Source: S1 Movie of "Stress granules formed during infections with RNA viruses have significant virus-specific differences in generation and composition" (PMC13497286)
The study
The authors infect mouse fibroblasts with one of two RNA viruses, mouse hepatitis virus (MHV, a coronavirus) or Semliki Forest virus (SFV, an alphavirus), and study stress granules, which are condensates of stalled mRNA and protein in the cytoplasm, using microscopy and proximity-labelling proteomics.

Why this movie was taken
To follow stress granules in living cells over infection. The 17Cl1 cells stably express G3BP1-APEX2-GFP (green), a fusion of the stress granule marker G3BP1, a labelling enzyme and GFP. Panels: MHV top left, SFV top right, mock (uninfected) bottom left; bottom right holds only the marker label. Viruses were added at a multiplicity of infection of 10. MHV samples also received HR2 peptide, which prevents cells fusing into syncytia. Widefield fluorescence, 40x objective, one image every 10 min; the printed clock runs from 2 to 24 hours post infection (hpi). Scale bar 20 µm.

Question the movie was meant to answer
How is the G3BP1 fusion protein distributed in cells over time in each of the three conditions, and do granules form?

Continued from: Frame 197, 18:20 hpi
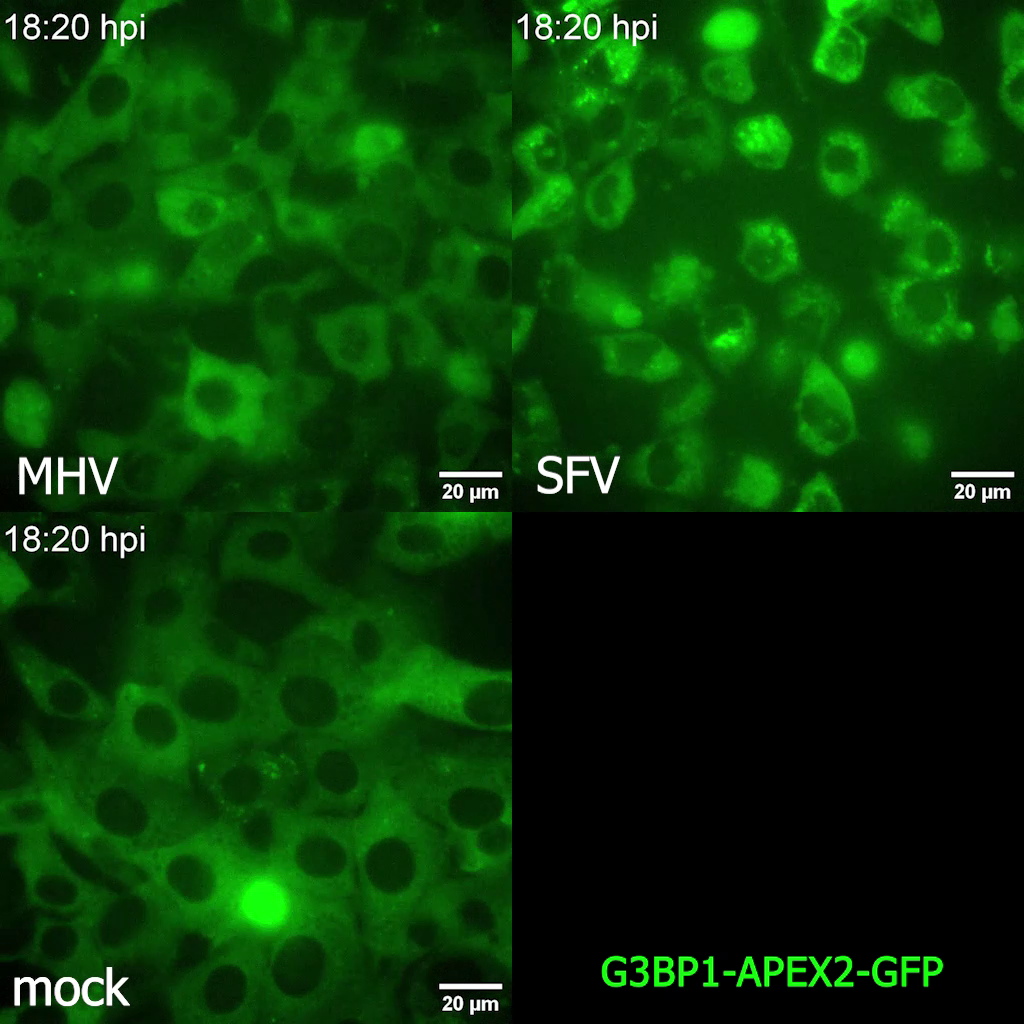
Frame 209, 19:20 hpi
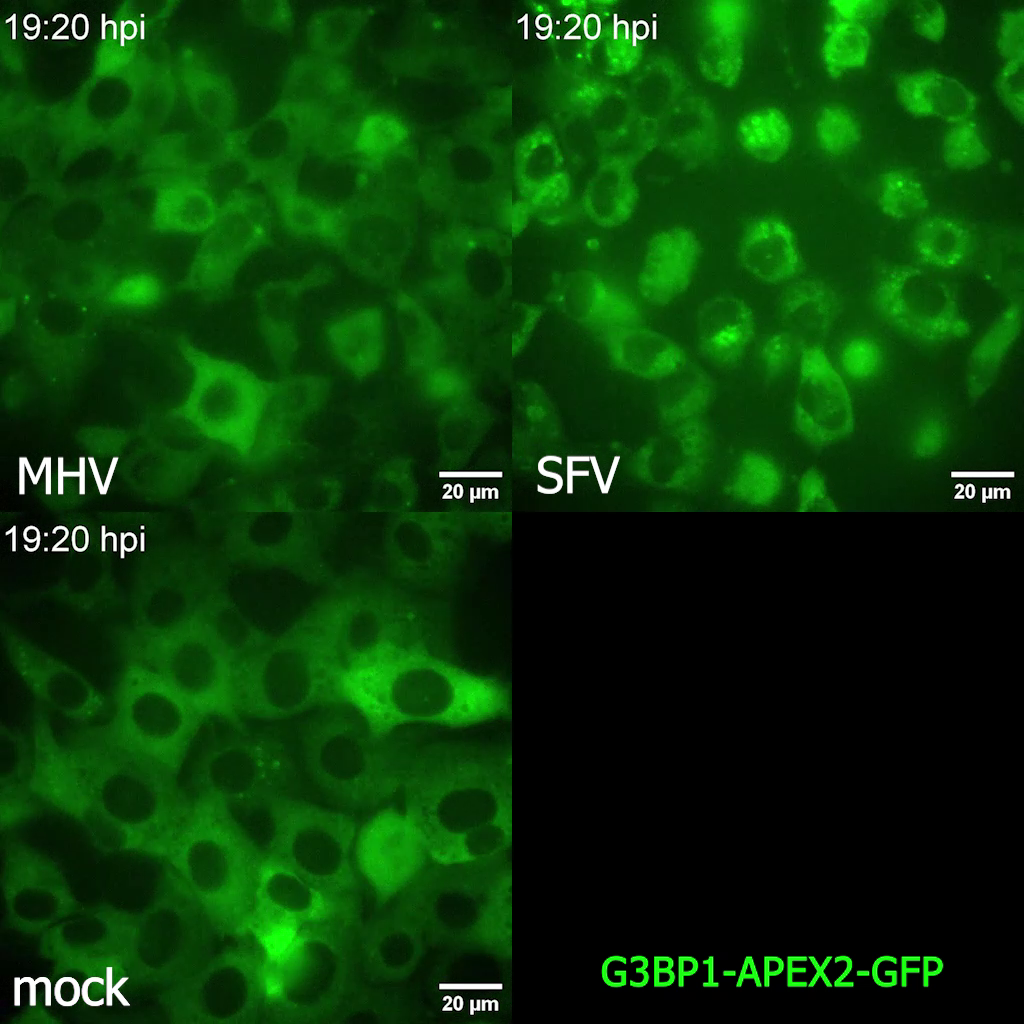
An uninfected cell has probably completed mitosis. The bright sphere becomes irregular by 18:40, and by 18:50 a dark nucleus excluding G3BP1 reappears beside a second bright mass. The mass is probably the sister, though its nucleus is not clear. This re-spreading argues against the death I left open. A second mock cell, on the right, retracts from about 18:50 and G3BP1 fills its nuclear area by 19:20, probably the next mitotic entry. The spotted mock cell loses some of its puncta, keeping a few on one side of its nucleus, so they are not wholly static aggregates.

SFV-infected cells keep collapsing: one in the upper right half, with a perinuclear ring, becomes a compact, grainy ball by 19:20. Survivors retain fine puncta, probably nsP3–G3BP complexes.

MHV-infected cells form no new granule wave. One right of centre contracts and loses its nuclear outline, while the lower-left compact cell disappears from view, perhaps by detaching.

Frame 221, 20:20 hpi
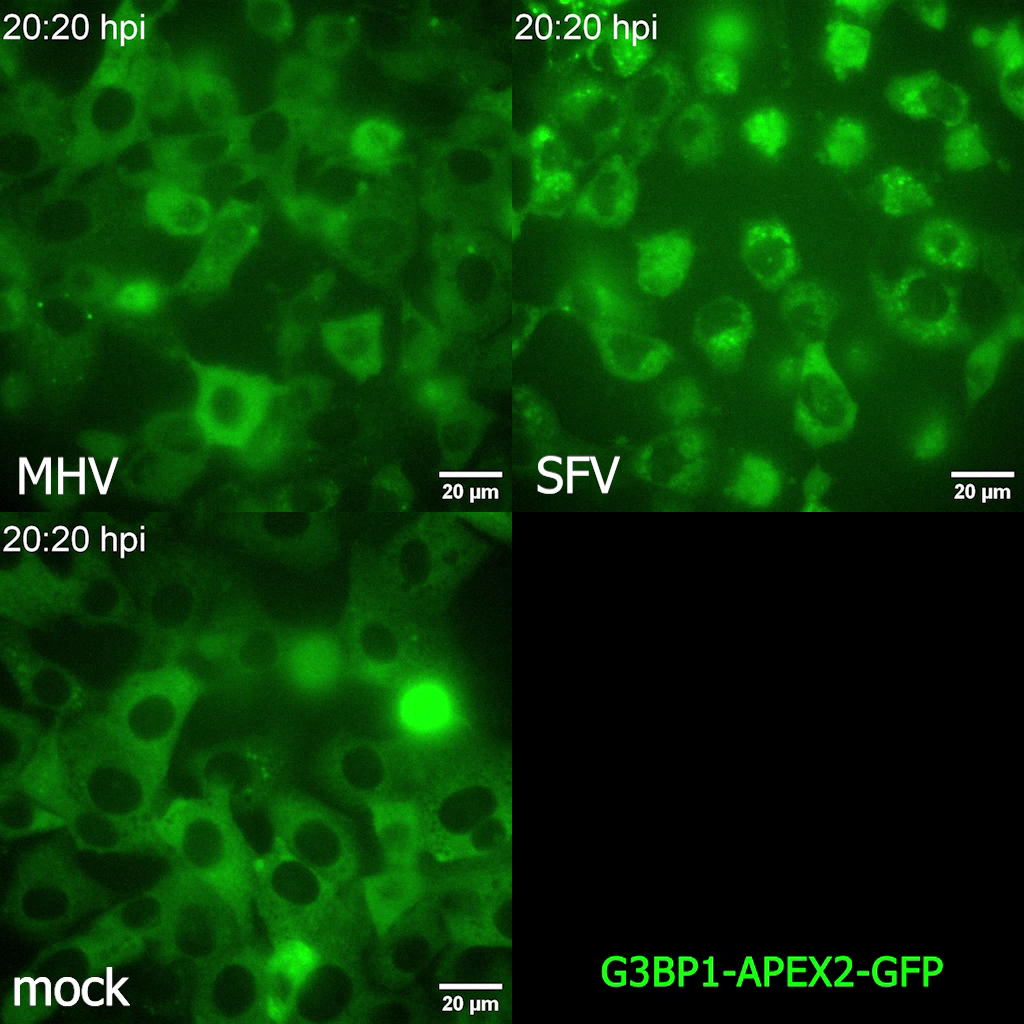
The mock culture keeps cycling. The right-hand cell I called a probable mitotic entry does divide: it is spherical by 19:30, elongates by 19:40, forms two bodies by 19:50, and both daughters are re-spreading by 20:20. Two more cells then round up. The strongest expressor retracts into a spindle shape from 19:40, with its nucleus still excluding G3BP1 at 20:00, and is a sphere by 20:10. Its dimmer left neighbour rounds at about the same time. Both are probably entering mitosis; gathering the same protein into a thicker cell explains the brightness without condensation. The spotted mock cell keeps its puncta beside the nucleus.

SFV-infected cells continue to be lost. A compact cell right of centre nearly vanishes between 20:10 and 20:20, probably by detaching, and a cell at the left edge with a punctate ring shrinks into bright clumps. Survivors, notably the right-hand group, retain perinuclear dots, probably nsP3–G3BP complexes.

MHV-infected cells stay nearly smooth. The contracted cell right of centre remains undivided after an hour, making ordinary mitosis unlikely.

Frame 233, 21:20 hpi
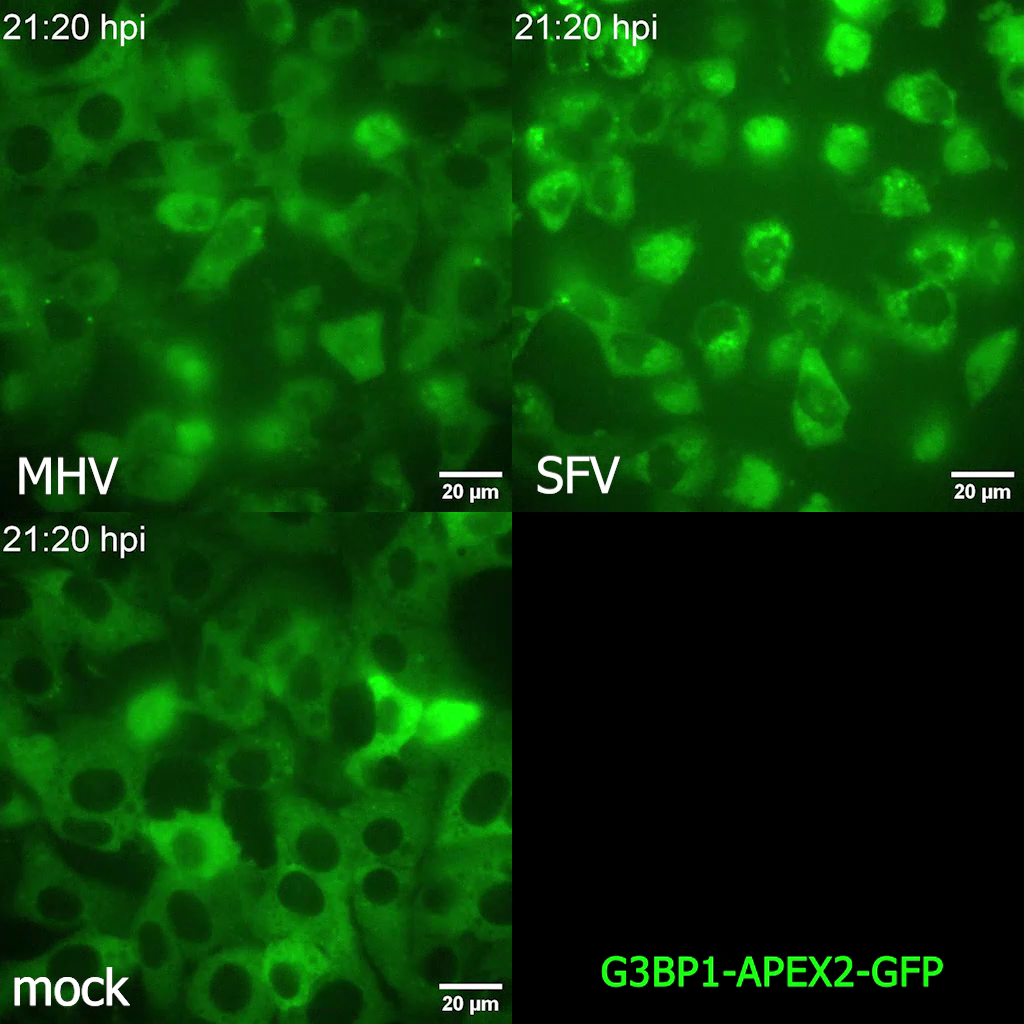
The mock culture completes more divisions. The strongest expressor separates into two bodies by 20:30; one excludes G3BP1 from a visible nucleus by 20:50 and spreads by 21:20, and neither daughter shows obvious granules. Its dimmer left neighbour gives way to lobed, spreading cells, probably another division. The lower bright mass left by the 18:40 separation now shows its own nucleus, confirming it as the second daughter. A cell to the left retracts and its nuclear outline disappears by 21:20, suggesting mitotic entry. The spotted cell's puncta are fainter and fewer.

An MHV-exposed cell probably divides too. The bright lower-central cell rounds from 20:30, G3BP1 fills its nuclear area by 20:40, and the sphere is replaced by two blurred bodies at 21:20, on either side of its former position. Re-formed nuclei would confirm this. This is the strong expressor that stayed smooth through the granule wave while its neighbours condensed G3BP1, so it may be uninfected; infection without sensing is also possible. Rounding in this culture is therefore not always cytopathic. Neighbours stay nearly smooth.

SFV-infected survivors, including the right-hand group, keep perinuclear G3BP1, increasingly as grainy rims rather than separate dots, still probably nsP3–G3BP complexes. Many cells remain compact, with no fresh wave of collapse.

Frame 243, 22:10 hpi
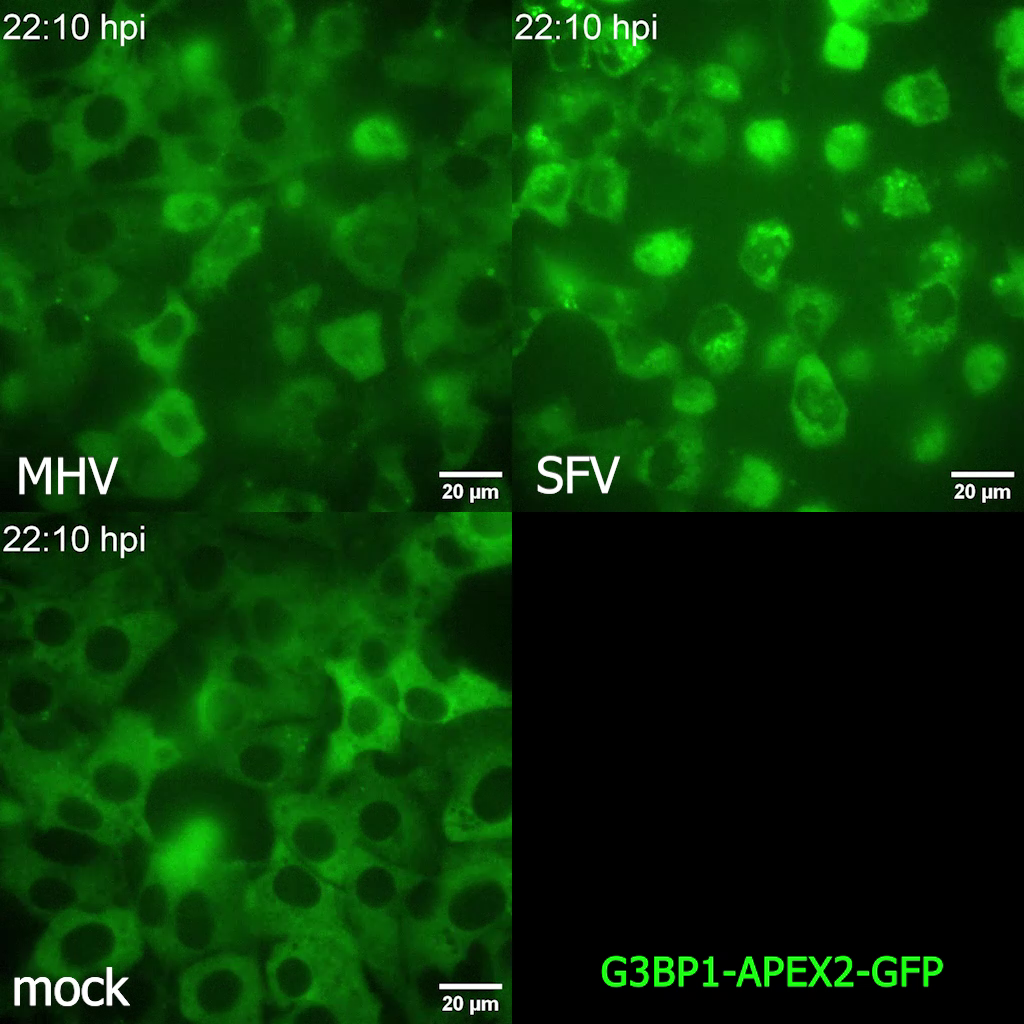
Mitosis continues without G3BP1 condensation, now confirmed in the MHV-exposed culture. The two blurred bodies there settle and exclude G3BP1 from re-formed nuclei by about 21:40 to 21:50, and by 22:10 both daughters have spread, with smooth cytoplasm. Whether this cell was infected is still unknown. Neighbours stay nearly smooth, so no second granule wave has begun.

In the mock culture, the leftmost rounded cell gives two bodies by 21:50 that then flatten, supporting the mitotic entry I suspected. Both daughters of the strongest expressor now show nuclei and spread, becoming dimmer as they thin. Below them, a cell whose nucleus was visible at 21:20 rounds by 21:40, withdrawing from its neighbours, and elongates by 22:00 to 22:10, probably in anaphase.

SFV-infected cells still collapse singly: a tapered cell at the right rounds up, and one beside it fades or lifts away. Perinuclear dots persist in the remaining right-hand cell, consistent with durable nsP3–G3BP complexes.

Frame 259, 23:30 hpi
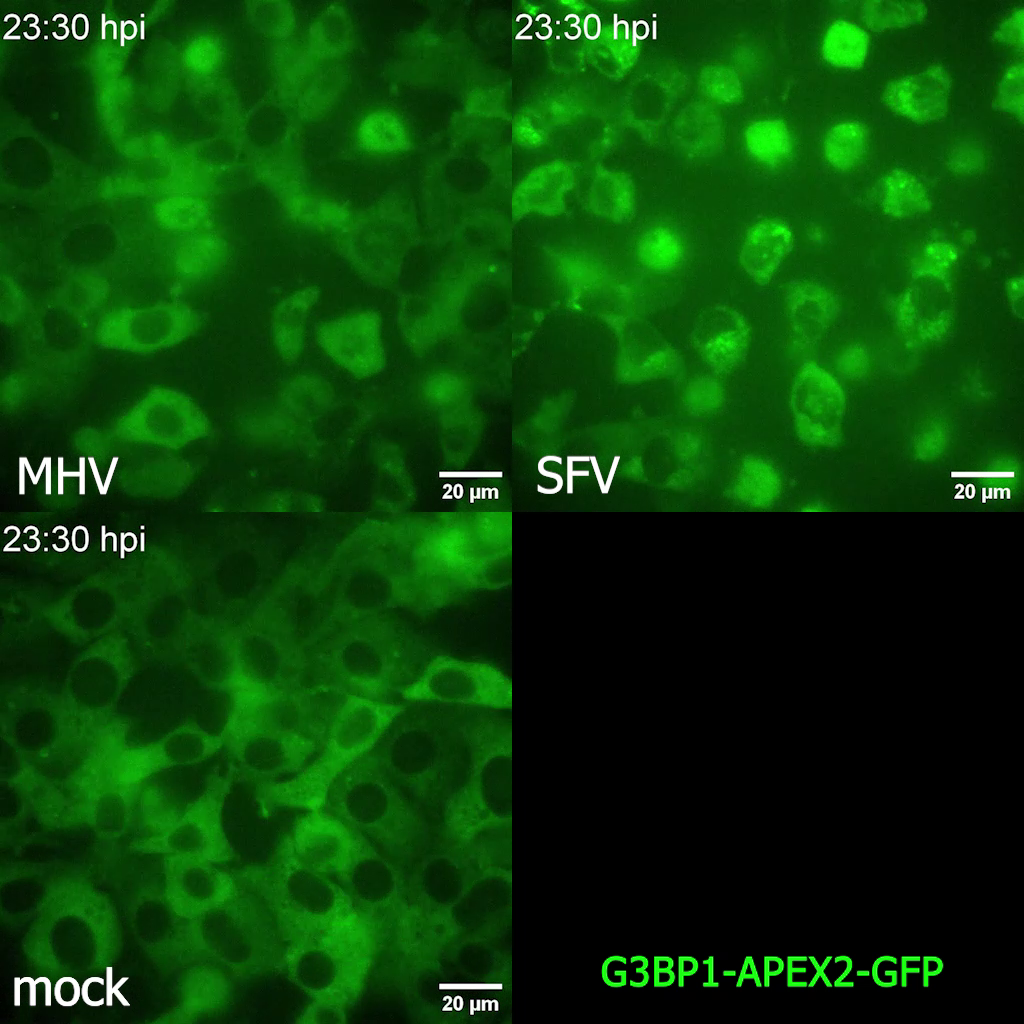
Uninfected cells finish another division without condensing G3BP1. The elongated mock cell splits into two bodies by 22:20, confirming anaphase. One daughter shows a nucleus excluding G3BP1 by 22:30 and spreads quickly, while the other stays thick until its nucleus becomes clear at about 23:10, so sisters can re-attach at different speeds. One daughter of the strongest expressor stretches into a spindle shape and crawls, its cytoplasm still without obvious granules.

In the MHV culture, two neighbours, probably the earlier daughters, keep a narrow contact until about 22:50, then move apart and flatten with smooth G3BP1. At the upper left a spread cell retracts between 22:40 and 23:00, loses its nuclear outline and is drawn into a lobed strand by 23:30, probably late cytopathic death. No second granule wave begins; G3BP1 alone cannot show whether host translation has recovered.

SFV-infected cells are by contrast nearly immobile, consistent with advanced cytopathic damage. The dotted survivor's upper neighbour shrinks by 22:40 into a bright clump ringed by small bodies, probably apoptotic fragments, and a compact right-hand cell has disappeared by 23:30, probably by detaching. The survivor and several other cells keep grainy G3BP1 around their nuclei, probably nsP3–G3BP assemblies, though condensation in failing cells could add to the grain.

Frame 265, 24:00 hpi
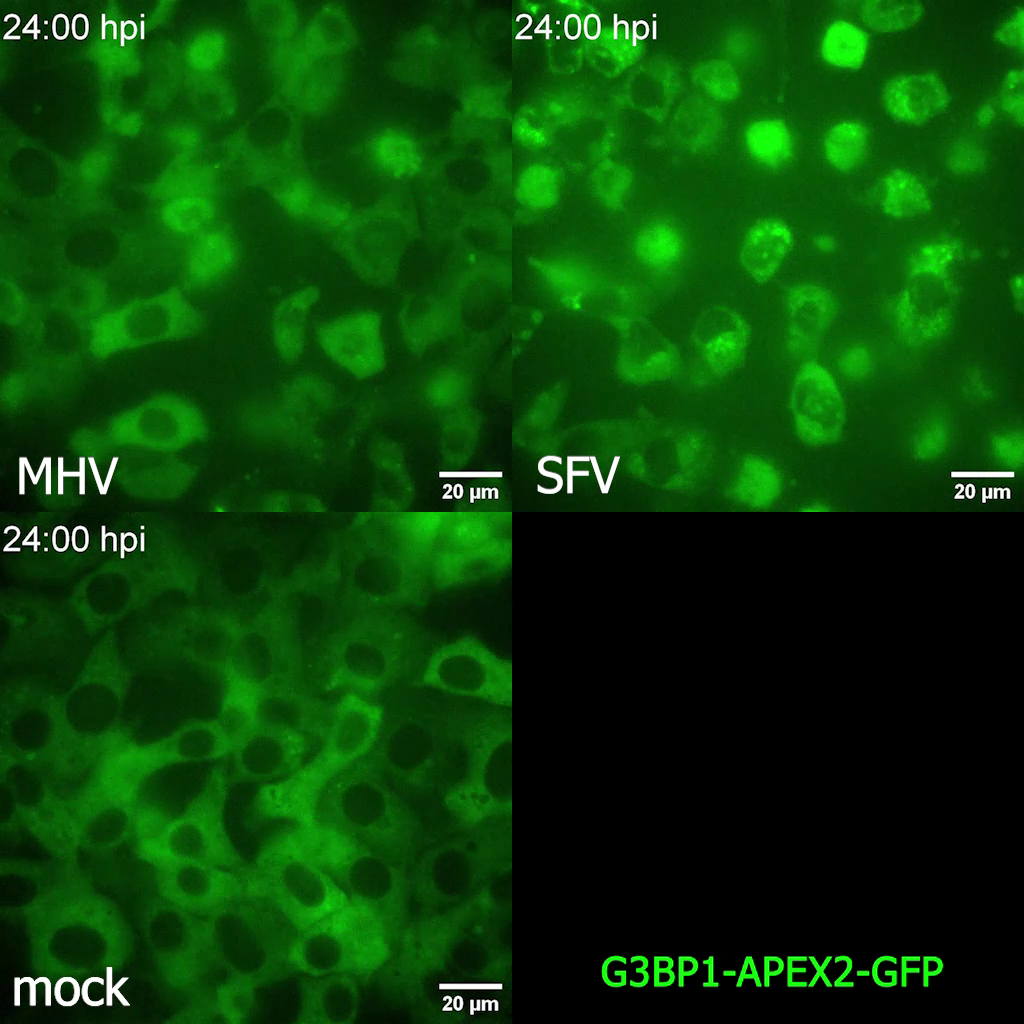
SFV-infected cells are still losing their spread shape at the end of the recording. A cell at the left edge that had an angular outline at 23:30 draws into a compact ball by 23:50 to 24:00, and its neighbour shrinks, probably from cytopathic damage. The right-hand survivor and others keep grainy G3BP1 around their nuclei, so the second kind of assembly outlasts the early stress granules by many hours, as stable nsP3–G3BP complexes would; separate dots are now hard to resolve.

The compact MHV-exposed cell toward the upper right, rounded for hours with only a faint nuclear outline, becomes lobed by 23:50 and more so by 24:00, probably blebbing as it dies. Neighbours keep G3BP1 nearly smooth, so the granule response was a single, transient wave.

Mock cells crawl over one another with G3BP1 dispersed, apart from the few puncta beside the spotted cell's nucleus. Lasting assemblies therefore mark SFV, transient ones MHV; the marker cannot show their composition or whether translation recovers.

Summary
G3BP1 stays dispersed while ribosomes occupy mRNA. When initiation stalls, for example after double-stranded RNA activates PKR, exposed mRNA lets it condense into stress granules. At 2 hpi most cells in all conditions held diffuse cytoplasmic G3BP1, with puncta in a subset, including some mock cells. SFV-infected cells condensed G3BP1 one after another from about 03:10; puncta in the field peaked at about 220 between 04:20 and 05:20, then fell by about 40% by 06:40. The total then levelled, because some cells kept large granules while others cleared theirs and, from about 09:00, many gathered G3BP1 into finer, often perinuclear puncta. These lasted for hours, turning into grainy rims late on. They are probably complexes with viral nsP3, which sequesters G3BP late in SFV infection in other work (PMC4450067). Many of these cells rounded or detached, especially after 17:00. MHV-infected cells responded later, from about 05:10: small scattered granules rose from about 30 in the field to a plateau near 150 from 07:00 to 08:40, declined from about 09:00, and were nearly gone by 13:20, with no second wave. Both infected cultures gradually stopped crawling, SFV first. Some MHV-exposed cells later contracted, and at least one divided. Mock cells kept crawling and dividing, with G3BP1 mostly dispersed.

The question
The movie answers this clearly for distribution and timing, and only partly for what the assemblies are. MHV induces one transient wave of granules: sparse spots at 02:00, scattered granules at 07:40, nearly smooth cytoplasm at 13:20 and later. A companion recording of the same line repeats this: wild-type MHV puncta peak near 08:40 and are mostly gone by 15:20, mock stays smooth, and an nsp15 endonuclease mutant makes more puncta that last longer, so nsp15 probably limits the response. SFV induces early granules, best seen from 03:50 to 05:20 and partly dispersed by 07:40, followed by lasting fine assemblies at 13:20 and 19:20 and grainy perinuclear G3BP1 at 24:00. Mock cells form no population-wide granules, although a few hold puncta at 02:00 and one keeps some at 19:20. G3BP1 alone cannot distinguish stress granules from nsP3–G3BP complexes or show whether translation recovers. The overexpressed fusion, one field per condition and late rounding or blur limit generality.

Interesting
1. SFV-infected cells switch abruptly and out of step; one filled with granules within a single 10-minute step. Each cell may cross a replication or PKR threshold. The staggering is clear; its cause is a guess. Imaging a reporter virus with G3BP1 at shorter intervals, with and without PKR, would test it.

2. The MHV-exposed cell that divided after 20:30 had stayed smooth throughout the granule wave while neighbours condensed G3BP1. It may have escaped infection, or been infected without being sensed; I am confident of the smoothness and division, not of the reason. Staining the same cell for nucleocapsid and double-stranded RNA would decide.

3. Infected cells lose motility. Images 30 minutes apart become steadily more alike in SFV from about 05:00 and in MHV through the granule wave, and stay so after MHV granules dissolve, while mock cells keep rearranging. Viral damage or lasting translation shutoff could cause this, so vanished granules need not mean recovery. I am confident of the trend, less of the cause. Puromycin labelling alongside tracking would test whether slow cells still make protein.

